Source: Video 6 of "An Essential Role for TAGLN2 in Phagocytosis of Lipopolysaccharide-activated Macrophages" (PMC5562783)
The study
The authors compare macrophages from wild-type mice and from mice lacking TAGLN2, a 22-kDa actin-binding protein, and test what the protein does in actin organisation, membrane movement and uptake of particles and bacteria.

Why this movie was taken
It is the wild-type recording of a pair; the other movie shows TAGLN2-deficient cells. Peritoneal macrophages, collected after thioglycollate injection, were treated with LPS (1 μg/mL) for 24 h, serum-starved for 3 h and stimulated with fMLP (200 nM). Transmitted light only, with no fluorescent marker: the legend and methods say DIC, the video caption says phase contrast; the frames look like DIC. Images were taken every 10 s for 10 min on an FV1000 microscope. The first frame shows a whole cell and the last a closer view of part of a cell, so the file seems to change magnification; whether both views are the same cell and period is not stated. No clock or scale bar is visible in these two frames.

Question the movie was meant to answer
How do the edge and surface membrane of a wild-type, LPS-treated macrophage behave over time under fMLP stimulation?

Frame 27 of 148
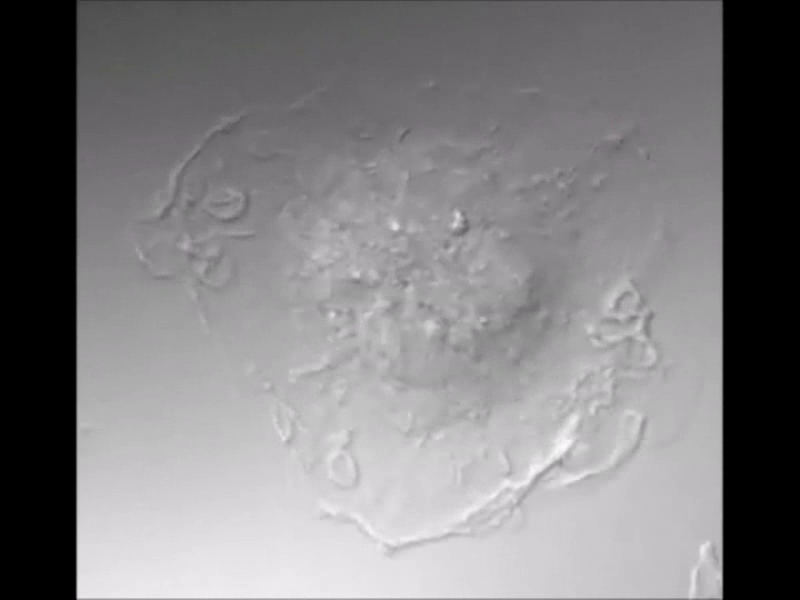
This is a wild-type peritoneal macrophage, primed for a day with LPS and stimulated with fMLP, a bacterial-type peptide. In phagocytes generally, fMLP acts through Gi-coupled formyl peptide receptors to engage PI3K and Rac, and Arp2/3 then builds branched actin that pushes the membrane out as thin lamellae. Where a lamella loses its hold on the substrate, it can lift and fold back as a ruffle, and a ruffle that closes on itself can trap fluid in a macropinosome. TAGLN2, present in this cell, binds actin filaments and may stabilise them; the comparison with knockout cells asks whether this membrane activity depends on it.

The cell is already widely spread: a thick, granular centre, holding the nucleus and probably many vesicles, is surrounded by a smooth, almost organelle-free lamella. Its surface is ruffled in separate patches rather than evenly. One long stretch of margin carries a tall, continuous fold, with a looped flap beyond it, while neighbouring margin bears crumpled, interlocking folds and the opposite side a curved ridge. Closed rings just inside the edge could be circular ruffles or cups, or macropinosomes already formed; DIC relief cannot separate these in one frame, nor show which folds are advancing or retracting.

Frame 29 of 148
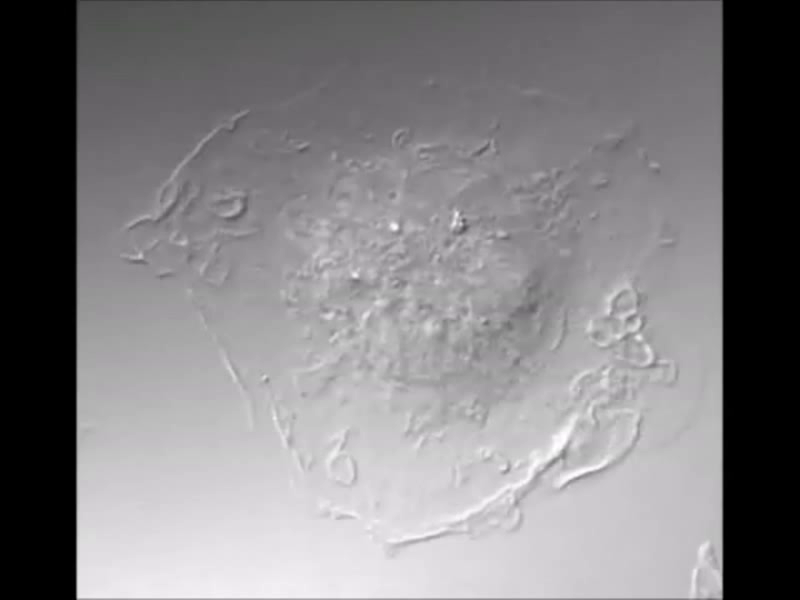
The macrophage is remodelling its ruffles locally while the cell body and overall spread area stay put. Probably one 10 s acquisition step separates these views, a pace that fits actin-driven folding rather than whole-cell migration. The tall marginal fold holds its position, but the flap beyond it opens into a broader loop with a distinct free lower end, and a smaller rounded lip swells outward farther along the same margin. Nearby, the crumpled folds resolve into a cluster of adjoining rings, as if sheets were curling and meeting. These could be cups on the way to macropinosomes, but no ring has yet been seen to seal or move inward.

At the opposite side, the pointed corner pushes out short projections, and a straight ridge sharpens along the adjoining edge, where a lens-shaped loop has flattened into a line. New Arp2/3-built actin probably drives the outward parts, while membrane tension or loss of adhesion could reshape the rest. The sharper granules in the centre may only reflect focus or video compression.

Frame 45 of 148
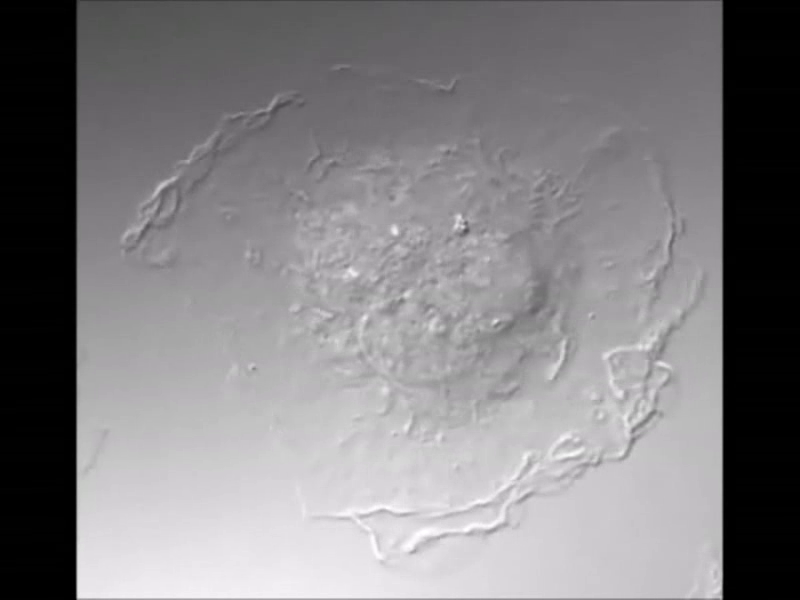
The macrophage is reorganising its scattered ruffles into long folds along two opposite margins, while the body stays anchored, its refractile granules barely shifting. This takes ten visible steps, so at least 100 s at the stated interval. The ring cluster first crumples, then lines up into a marginal ridge that lengthens along the edge; finally an angular loop opens from it. This weakens the idea that those rings were maturing macropinosomes: most seem to be transient folds absorbed into a larger ruffle, though small vesicles could be missed.

The neighbouring tall fold splits into an inner ridge and an outer lip, as would happen if a new lamella advanced beneath an older ruffle folding back. The outer flap breaks up, and an oval loop closes beside it and then persists near the edge, a better cup candidate, though sealing is unproven. Meanwhile the opposite corner's inner rings vanish as its margin builds a braided fold, and the straight edge between loses its relief. Localised Rac–Arp2/3 activity could explain this uneven pattern; flattening or a focus shift could also hide the quiet edge.

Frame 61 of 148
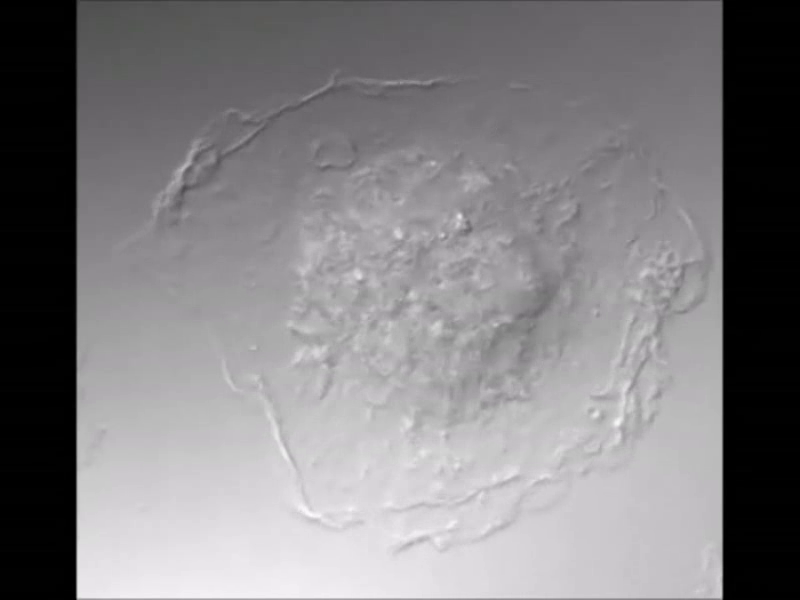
The macrophage shifts its ruffling to new stretches of margin without moving its body, over at least another 100 s. The formerly quiet edge first raises a small knob, then a taut, straight ridge that strengthens between the knob and the neighbouring corner. The edge may be lifting and folding there, or drawn tight by tension between adhesions; DIC cannot tell which. The braided fold on the far side joins the isolated fold beside it into one long ridge, smooth for much of its length but still knotted near the corner, while the double fold elsewhere weakens and fragments. Actin assembly and disassembly are therefore probably regulated locally.

The angular loop collapses into parallel folds, and farther along the same margin a froth of small rings builds beneath a rounded outer lip. The oval loop I favoured as a cup flattens into the ridge, which argues against it having sealed. A small ring just inside these folds persists and is a better vesicle candidate. Another, larger ring now lies beside the granular centre, perhaps a vacuole or circular ruffle.

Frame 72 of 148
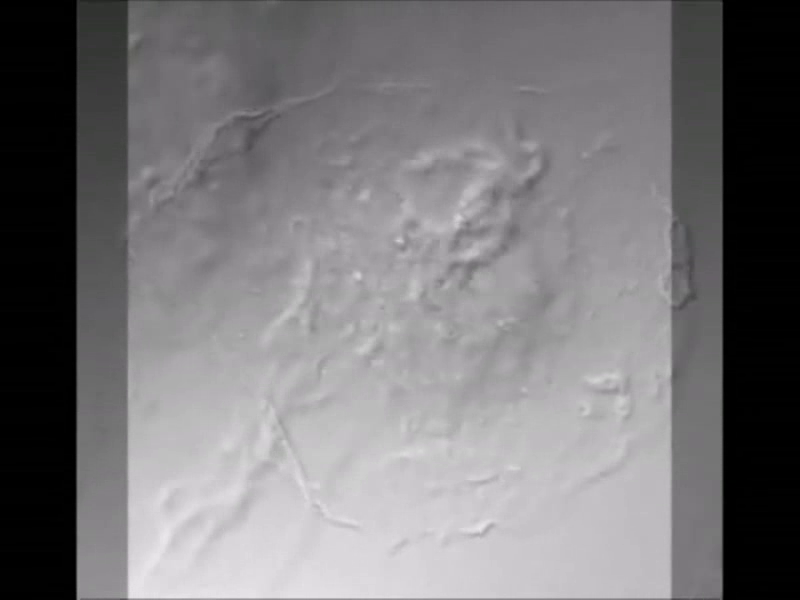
The macrophage begins to spread again beside the weakening double fold: a thin, smooth lamella slips out beyond the old folds, and its faint edge bridges the stretch where they have broken up. Branched actin probably drives it. Meanwhile a magnified replay of this same cell, starting from its earliest images, fades in over the scene. The broad wavy sheets beyond the straight ridge and the coarse folds across the granular centre belong to that earlier time, so they cannot be read as new protrusions, nor the fading organelles as loss of structure.

Other changes keep to the cell's present margin. The rounded lip beside the froth of rings closes into a narrow, elongated loop, and the knotted rings in the opposite fold open into a lens-shaped pocket between two ridges. Actin-supported sheets are probably still meeting and separating, while the straight ridge stays put. The small ring inside the margin also persists as the folds beside it thin, strengthening the case for a vesicle, though its formation and sealing were not seen. Beside it, a short fold thickens into a compact loop and a second small ring appears; both could be membrane pockets left by the collapsing ruffle.

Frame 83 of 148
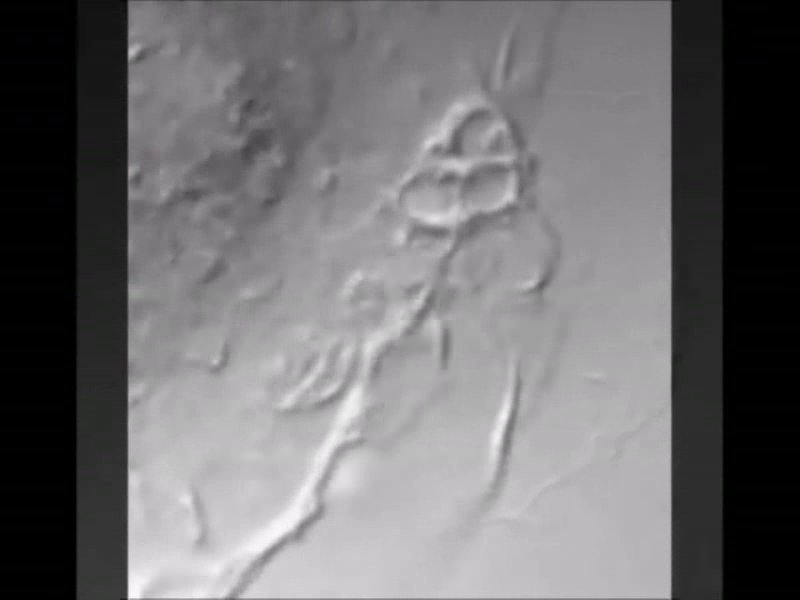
The macrophage is now replayed at about 2.3 times the magnification, showing one flank in the moments before my first view: a persistent thick ruffle with rapidly changing folds on either side. The thin wavy line beyond it is the fading whole-cell view, where the freshly spread, smooth edge sharpens into a ridge, probably because it too starts to lift.

In the replay, broken folds along the margin join into a continuous, thick ridge in probably 20 s or so. Outside it, a thin lamella develops a curved lip; the lip then weakens as a straight ridge beside it lengthens. Its free edge is probably lifting into a fresh ruffle in front of the older one, driven by new branched actin where adhesion is weak.

At the ridge's end, membrane walls enclose several chambers. The uppermost narrows and the lower ones rearrange into a side-by-side pair, which suggests flexible sheets meeting and re-dividing. These are the ring cluster that crumpled into a ridge in the whole-cell view, so they were probably open folds rather than sealed cups. Behind the ridge, wavy folds line up and then curl into loops, perhaps membrane collapsing back onto the surface.

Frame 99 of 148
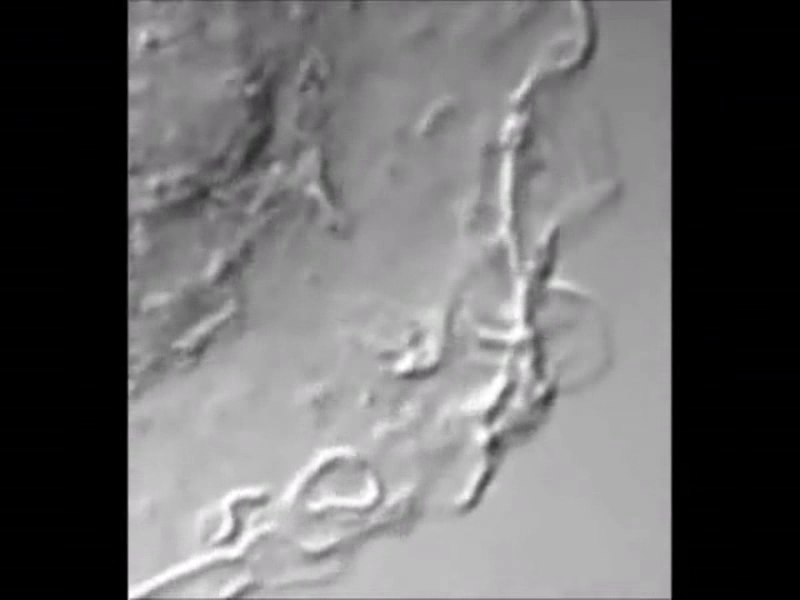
The macrophage advances a thin lamella and then folds much of it back into marginal ruffles that sweep inward. This is the magnified replay of the flap's opening and break-up already seen in the whole cell, so it adds detail rather than a second round of events. The straight outer ridge widens into a broad flap joined to the older ridge, with a faint lamellar edge beyond it, which supports a fresh ruffle lifting ahead of the old one. The flap then breaks into stacked folds. A long ridge takes over farther along the margin and travels inward by about a twentieth of the cell's width, probably within 1.5 min. Branched actin probably drives the advance, while weak adhesion, membrane tension and perhaps rearward actin flow or myosin pull help the sheet fold back.

The chambers crumple and give way to ladder-like compartments that narrow into the new ridge, confirming that they were transient folds. The D-shaped loop near the old ridge is the oval loop that later flattened in the whole-cell view, so its persistence here is no sign of sealing. Meanwhile a thin, rounded lip emerges beyond the new ridge, so protrusion is already restarting there.

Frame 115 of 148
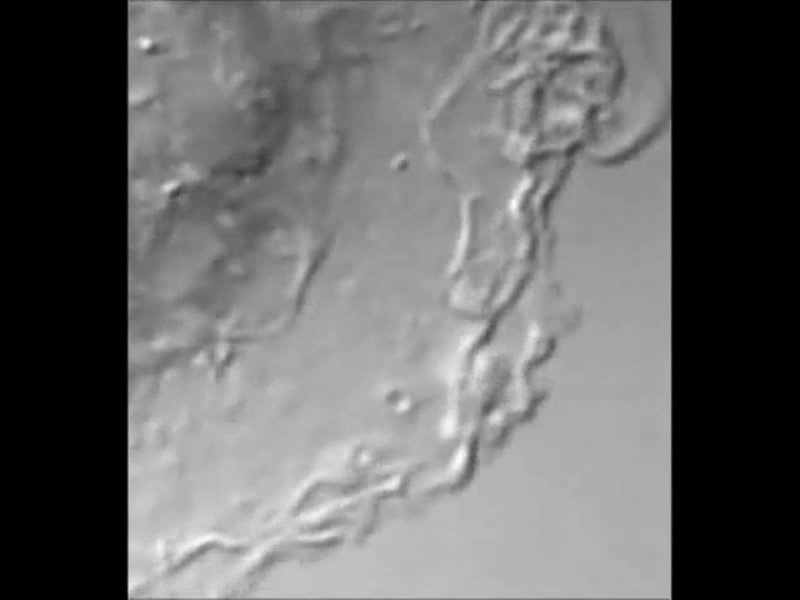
The macrophage keeps pushing out thin sheets and crumpling them back, and over at least 100 s it may also take in fluid. Still in the magnified replay, a small round ring appears just behind the margin as the curled fold nearby shrinks. It then stays round and almost still while the ruffles around it change completely. This is the small ring already noted inside the margin of the whole cell, and its appearance can now be followed. It is the best macropinosome candidate, though its sealing was not seen and it could be an existing vesicle coming into focus.

The D-shaped loop flattens into parallel folds, as its smaller image did, so it was mostly an open ruffle; a tiny ring among its remnants might be trapped fluid. The square-walled pocket, seen before as an angular loop, opens quickly, then breaks into two crumpled clusters and rearranges again. A brief focus loss hides part of that collapse.

Farther along, a broad lamella advances and folds into a dense tangle, the earlier froth of rings seen closer, with a new smooth lip already beyond it. Branched actin probably drives each advance, with poor adhesion favouring fold-back.

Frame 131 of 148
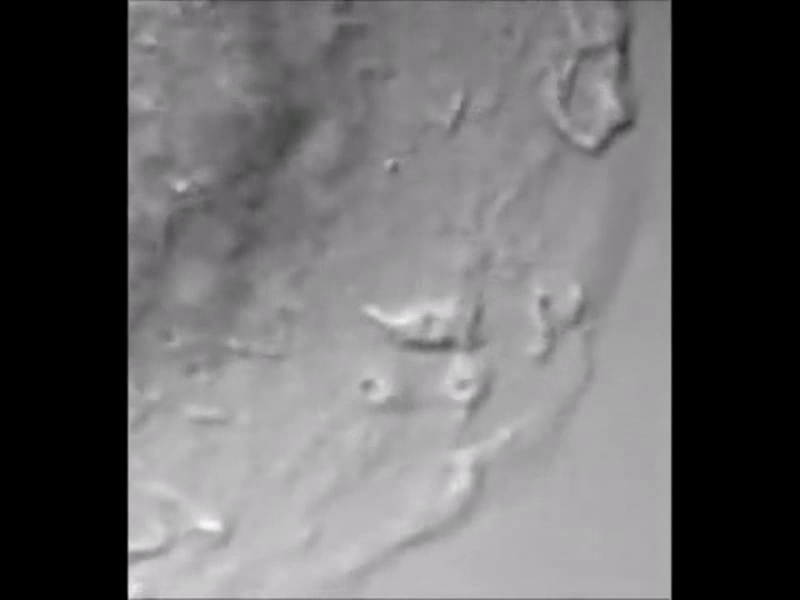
The macrophage switches from folding its margin to spreading it, and net advance now outpaces fold-back. The magnified replay shows fully the lamella that the dissolve had half hidden: it slips out beneath and beyond the old ridges, first with a wavy edge and then a smoother one, while those ridges flatten and break up behind it. The edge gains roughly 4% of the cell's width, probably within a minute or so. Branched actin probably drives the advance, perhaps with better adhesion. Softer contrast during the fastest change may exaggerate the fading, but the margin clearly ends farther out.

Ruffling persists in patches. The dense tangle shrinks away while the rounded lip beside it becomes a thick-walled, angular pocket. An inner ridge grows a hooked end, which gives way to a stubby crest. On the fresh lamella, a short fold rises just inside the edge and curls into a fork.

The ring favoured as a macropinosome survives all this and drifts inward by about its own diameter, unlike the granules, which strengthens its case. The second ring appears where an old ridge collapsed, possibly trapped fluid. The tiny ring from the flattened D-shaped loop disappears, so it was probably only a fold.

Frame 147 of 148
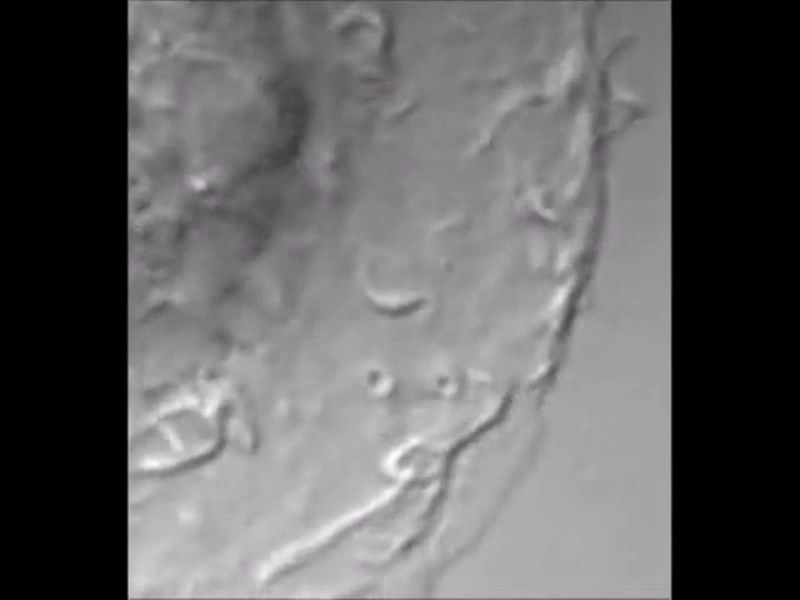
The macrophage reverses its spreading: the smooth new margin rises into a sharp ridge and moves back, then a fresh lamella emerges beyond it. The edge thickens first; small lobes then push out below and widen into a thin, smooth sheet. My suggestion that better adhesion sustained the advance now looks weak, since the sheet held only briefly. Poor attachment, perhaps with myosin pull, probably lets it fold back, while branched actin restarts protrusion beneath.

Along the neighbouring flank the angular pocket narrows and collapses into marginal folds, so it was not a sealed vacuole, and small pointed projections remain outside. A hooked fold at the new ridge curls into a nearly closed loop, and scattered folds near the granular centre join into a pocket with a cross-wall; both are possible cups, unsealed so far.

Both rings survive while the inner ridge shrinks to a crescent. The second becomes smaller and drifts inward, which supports a macropinosome, though fluid uptake remains unproven without a tracer.

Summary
This LPS-primed macrophage continually builds and dismantles thin membrane sheets around an anchored body. In phagocytes generally, formyl peptide receptors drive Rac and Arp2/3 to push out branched-actin lamellae, which fold back as ruffles when adhesion fails. In the whole-cell view (frames 27–61, probably 3.5–4 min), separate folds and rings merged into long marginal ridges, then ruffling shifted to other stretches of edge while the refractile granules barely moved. From about frame 63 the film dissolves into a replay of the same cell and the same period, one flank enlarged about 2.3 times. Each close-up frame repeats the whole-cell image shown some 59 frames earlier, so events seen in both views count once. The close-up showed ridges sweeping inward as lamellae folded (frames 83–115). Spreading then won briefly (115–131), and finally the new edge rose into a ridge with fresh lamella beyond it (147), a stage the dissolve hides in the whole-cell view. Most loops and chambers collapsed, but two small rings persisted and drifted inward. Either pass spans probably 8.5–10 min. Times are estimates from the 10 s interval, because no clock is visible and some images are repeated or skipped.

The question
The wild-type macrophage keeps its edge and surface highly active under fMLP: sheets advance, lift, fold and collapse locally, within tens of seconds to a couple of minutes, without net movement of the body. The movie answers this descriptive question clearly, though for one cell. Frames 27 and 45 show marginal folds being rebuilt around stationary granules; frames 115, 131 and 147 show tangled folds, a spread lamella and its fold-back. It answers only partly what fMLP contributes, since no pre-stimulation period is identified and 24 h of LPS alone gives macrophages patches of ruffles that travel over the surface (PMC8355319). The paired knockout movie shows a cell with a thinner, plainer edge and fewer thick folds, which fits a role for TAGLN2, but one cell each cannot establish it; quantification across cells is needed. Actin, adhesion and fluid uptake are inferred.

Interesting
First, few membrane loops outlast the ruffles that surround them. Most candidate cups flatten, whereas two rings survive to frame 147, so sealing may be a rare outcome of ruffling. In other macrophages, ruffles that seem to close can fall back when PI3K is inhibited (PMC8355319). I am fairly sure of the rings' persistence, but only moderately sure that they are macropinosomes. Fluorescent dextran with a membrane marker would test this.

Second, ruffling moves between stretches of margin (frames 27–61), although fMLP was presumably uniform. Local positive feedback followed by a refractory phase could explain this, and the LPS priming may set the pattern. I am confident of the patchiness, less so of the mechanism. Imaging F-actin with a PIP3 or Rac reporter, before and after fMLP and with PI3K inhibited, would test it.

Third, new lamella emerges beyond or beneath ridges that are still folding or moving inward (frames 83–147), so protrusion may restart before the older actin is dismantled, and weak adhesion may set how long each sheet lasts. I am fairly sure of the sequence, unsure of the cause. Interference reflection imaging with a paxillin marker, varied substrate coating and myosin inhibition could separate adhesion from contraction.

